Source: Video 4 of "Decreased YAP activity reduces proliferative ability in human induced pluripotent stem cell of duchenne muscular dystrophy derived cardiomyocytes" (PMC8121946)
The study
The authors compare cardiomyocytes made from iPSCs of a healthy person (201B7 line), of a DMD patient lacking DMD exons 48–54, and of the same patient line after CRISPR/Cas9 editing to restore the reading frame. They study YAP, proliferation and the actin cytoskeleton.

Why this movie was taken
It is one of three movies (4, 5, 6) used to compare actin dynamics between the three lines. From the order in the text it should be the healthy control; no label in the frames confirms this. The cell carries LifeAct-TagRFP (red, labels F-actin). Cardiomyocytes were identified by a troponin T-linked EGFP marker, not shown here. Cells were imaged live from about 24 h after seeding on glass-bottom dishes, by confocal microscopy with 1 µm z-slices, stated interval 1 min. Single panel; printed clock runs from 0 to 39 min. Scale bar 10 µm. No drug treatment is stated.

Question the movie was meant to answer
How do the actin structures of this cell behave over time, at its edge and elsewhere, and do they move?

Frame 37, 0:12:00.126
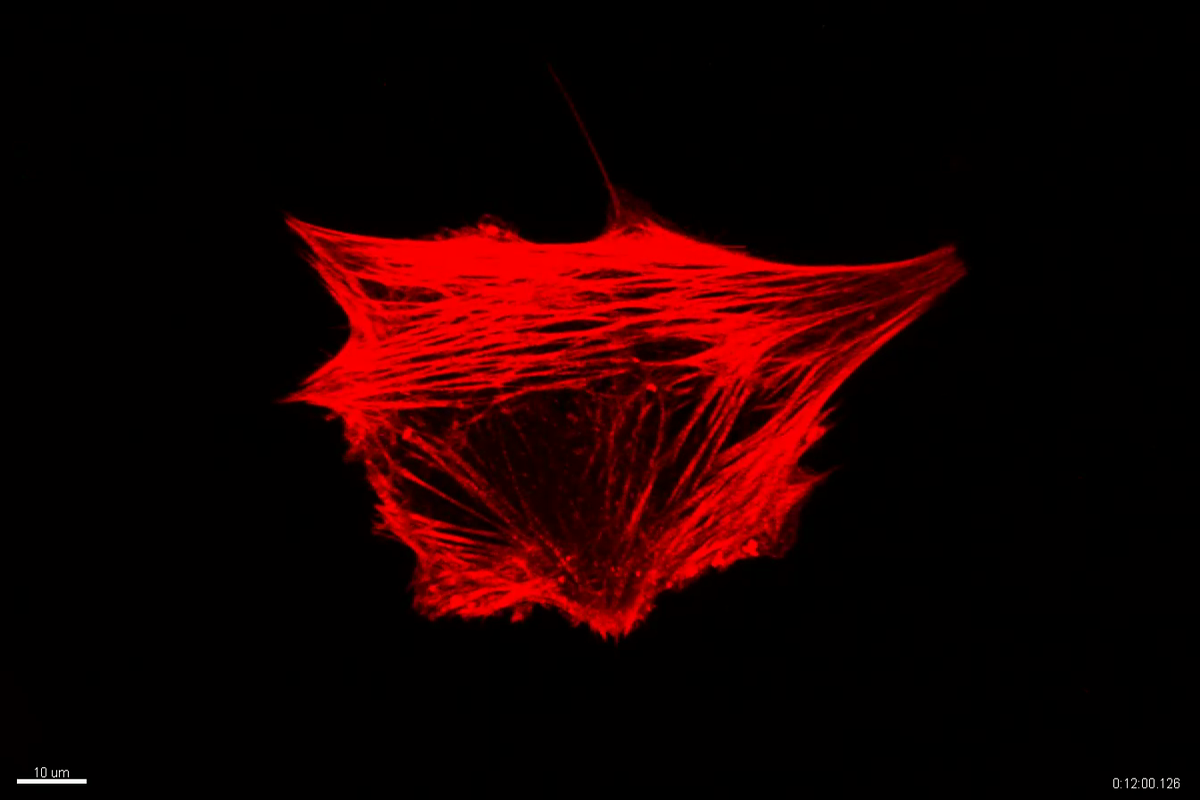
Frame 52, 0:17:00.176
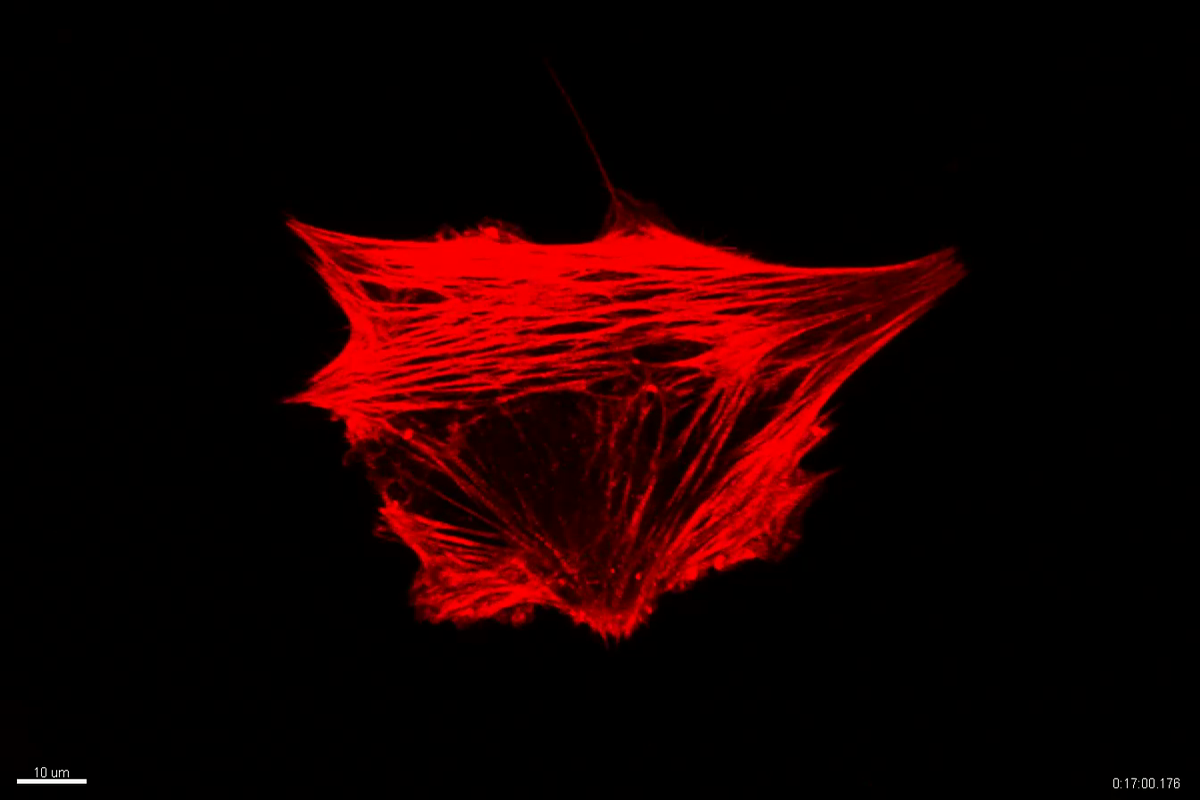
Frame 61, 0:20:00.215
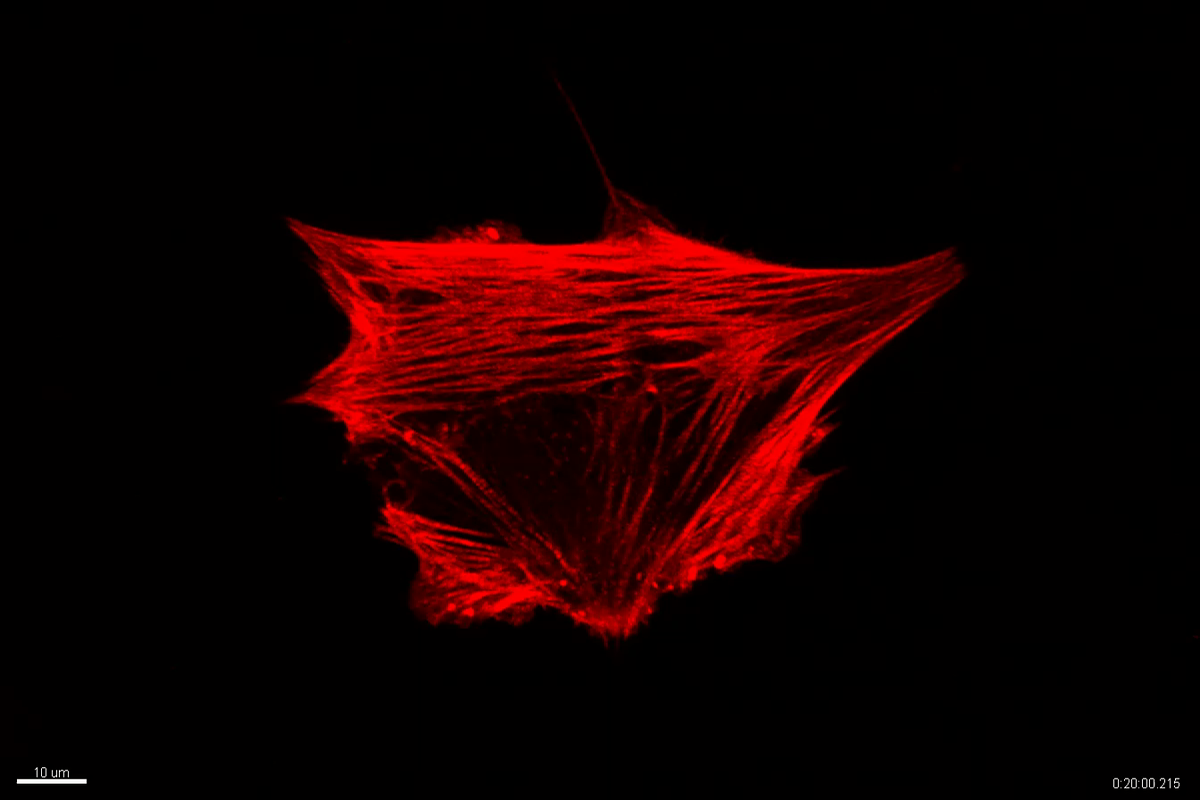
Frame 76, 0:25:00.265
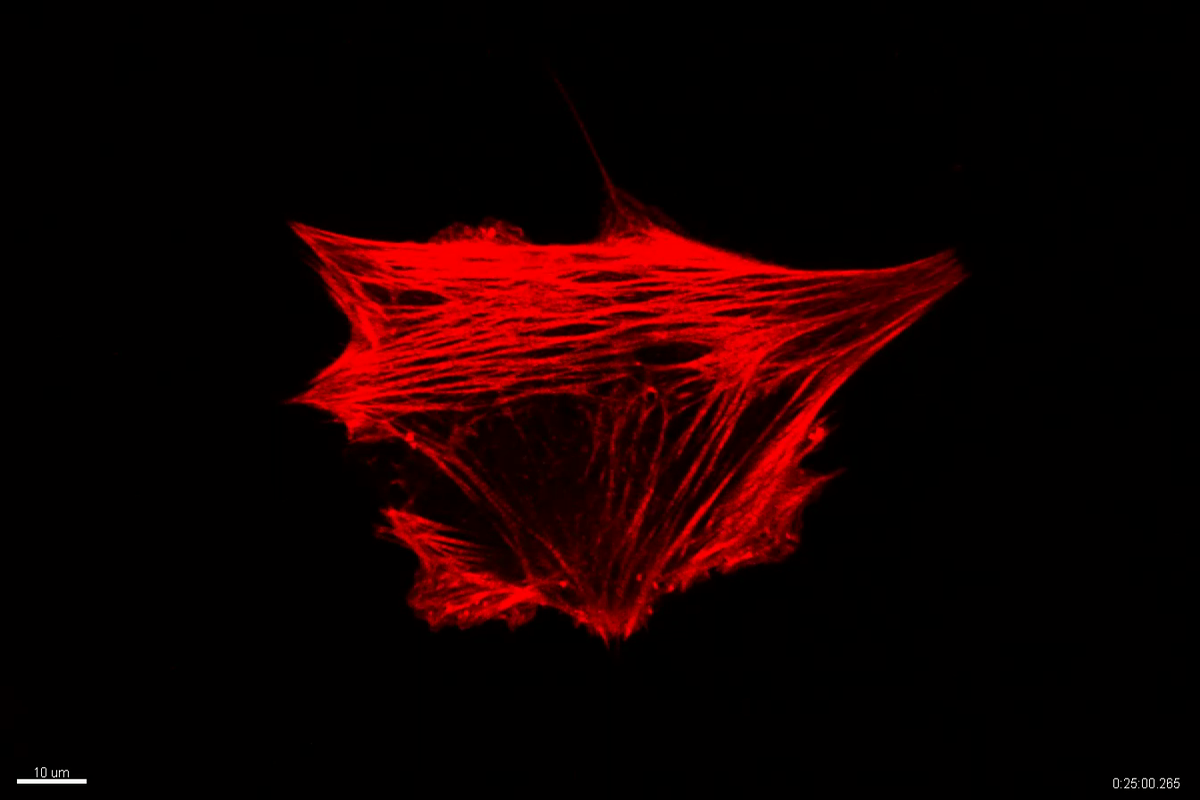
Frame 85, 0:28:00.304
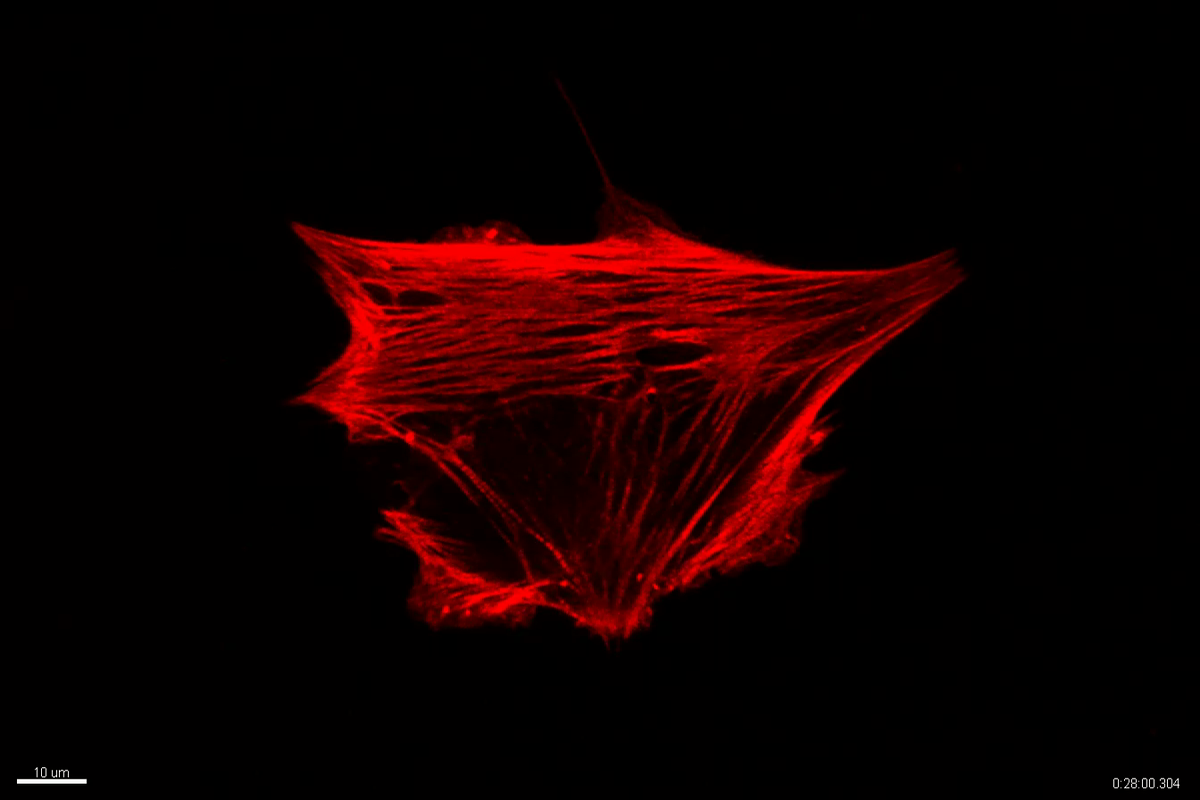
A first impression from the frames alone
Actin is lost on both sides of the central fan, while fan and main bundles survive. Frames show the left rim disappearing first (about 12-20 min). The inner fibres of the left flank and the inner strip of the right flank then go (about 17-38 min), leaving granular outer edges and smooth-bordered dark zones on both sides of the fan. At matched focus the main bundles fall much less, so bleaching or focus alone is a poor explanation. Inference: the cell may be shedding actin that is not on its main load path and simplifying toward one long axis. A local RhoA drop, adhesion loss, rising volume or sheet thinning, or light damage could produce the same pattern. The two-sided pattern makes one random adhesion failure less likely.

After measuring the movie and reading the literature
Side actin bundles drift outward as actin fades
In one heart-muscle cell, actin fades on both lower sides while the main bundles last, and in that one cell the side bundles also seem to drift outward at about 0.3 to 0.4 micrometres a minute as they fade.

This is one cell, with no repeat. The tests that would fix the cause, raw z-stacks, membrane, adhesion and myosin markers and a light-dose series, cannot be run from the files.

The cell begins as a broad shield of actin: parallel bundles across the top, a fan of thin cables converging on a lower apex, and dense sheets on both lower flanks. Over 39 minutes the flanks clear. The upper left rim fails first, with ring-like outlines, then the inner left flank, then the inner right strip. They fall to 5%, 8% and 25%, while main bundles keep 50-69%; from 12 min, with much less saturation, 7-29% against 55-74%. Bleaching, focus and clipping alone cannot do this. The observation is confirmed, except that the fan keeps its shape but dims at least as much as the main bundles.

The first reader described disappearance in place. After drift removal, kymographs across both flanks show bundles travelling in parallel outward. Correlation at one-minute lag is outward in 8 of 8 line-windows, at 0.29-0.43 um/min, and in 16 of 16 tests from 18 to 32 min; fan and main bundles barely move. The right inner border advances at 0.28 um/min while its outer edge is still. Integrated flank signal also falls more than main (0.24-0.34 against 0.57), so actin is lost as well as moved.

Evidence against is real. Between 8 and 20 min, 6 of 16 tests preferred an inward match, including two on the line through the paper's box. Window-median flow and a shear fit gave near zero. I think static texture masked the motion there, but that is a judgement.

Other cells do not repeat it: outward dominance in 0 of 3 usable movies (15 outward against 167 inward, 0 against 31, 11 against 32); Movie 8 leans outward, 7 against 2, but is too sparse. This cell gives 95 against 15, not all in the flanks, and windows overlap.

The paper calls tracked motion retrograde flow and reports speed without sign. Fig 7C identifies this as the control cell and puts the box on the lower right flank. The authors' own track directions are unknown, and one cell does not overturn their comparison.

Why the flanks move and fade is untested: release from the fan, pull toward edge anchors, light or LifeAct stress, or settling in z. The load-path idea is equally untested. Searches reached abstracts only, so novelty is weakly supported.

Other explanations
1. In-place disassembly only (local RhoA drop, adhesion loss), with an outward-moving front: about 20%. For: 66-76% integrated loss in flanks against 43% in main; upper left rim fades with little movement; near-zero window medians. Against: several parallel stripes translate.

2. Sheet tilting or settling in z, seen as sideways motion in the projection: about 15%. Not testable here. Against: signal falls while fan and right edge stay put.

3. Temporal aliasing of inward flow: about 5%. For: inward best matches in 6 of 16 early tests, including the line through the paper's box at lags 2 and 3 (0.35 against 0.32; 0.33 against 0.30). Against: lag 1 outward 8 of 8, later 16 of 16, and the unaliased right border moves out.

4. Bleaching, focus or saturation alone: under 3% for the selective loss.

5. Stage drift: about 2%. Drift removed; sides move apart in x.

As an upstream trigger, not exclusive: light damage or LifeAct load, about 40%. For: strong bleaching, ring-like outlines, known LifeAct effects (abstracts). Against: the change is local, and Movies 2, 5 and 6 dim without outward dominance. Untested.

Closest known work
Only the source paper, PMC8121946, was opened (passages and Fig 7). Same cell and region: it reports speed and calls it centripetal. Left as new: the selective two-flank loss, and outward direction in this one cell.

Seen as abstracts only, none opened (the read of PMC4714978 was refused for lack of calls):
PMC4714978: stress-fibre precursor arcs fuse during centripetal flow; same structures, opposite direction.
PMC6307863: muscle stress fibres give rise to sarcomeres in human cardiomyocytes; same cell type, abstract does not mention outward drift.
PMC12936205: actin waves guide outward microcluster movement in lymphocytes; outward direction shared, other structure and cell.
PMC8576398: LifeAct-GFP overexpression disrupts cardiomyocyte actin; supports the probe rival.
So comparison with outside literature is at abstract level.

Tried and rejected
Window-median flow with broad and fine filters: near-zero flank motion. Shear fit: mostly zero. Taken as biased by static envelope and saturated areas, but reported as not supporting motion. Removing the sliding time mean showed the motion; time-shuffled nulls peaked at 0.09-0.18 against 0.46-0.64 in flanks at lag 1. The same tool finds inward flow in Movies 5 and 6. In this cell's 95 outward windows some lie outside the flanks, on the top bundles and left margin (a check picture), so 95 is not a flank-only count. One script gave no output. Automatic left border trace rejected. Final paper read and supplement page refused for lack of calls.

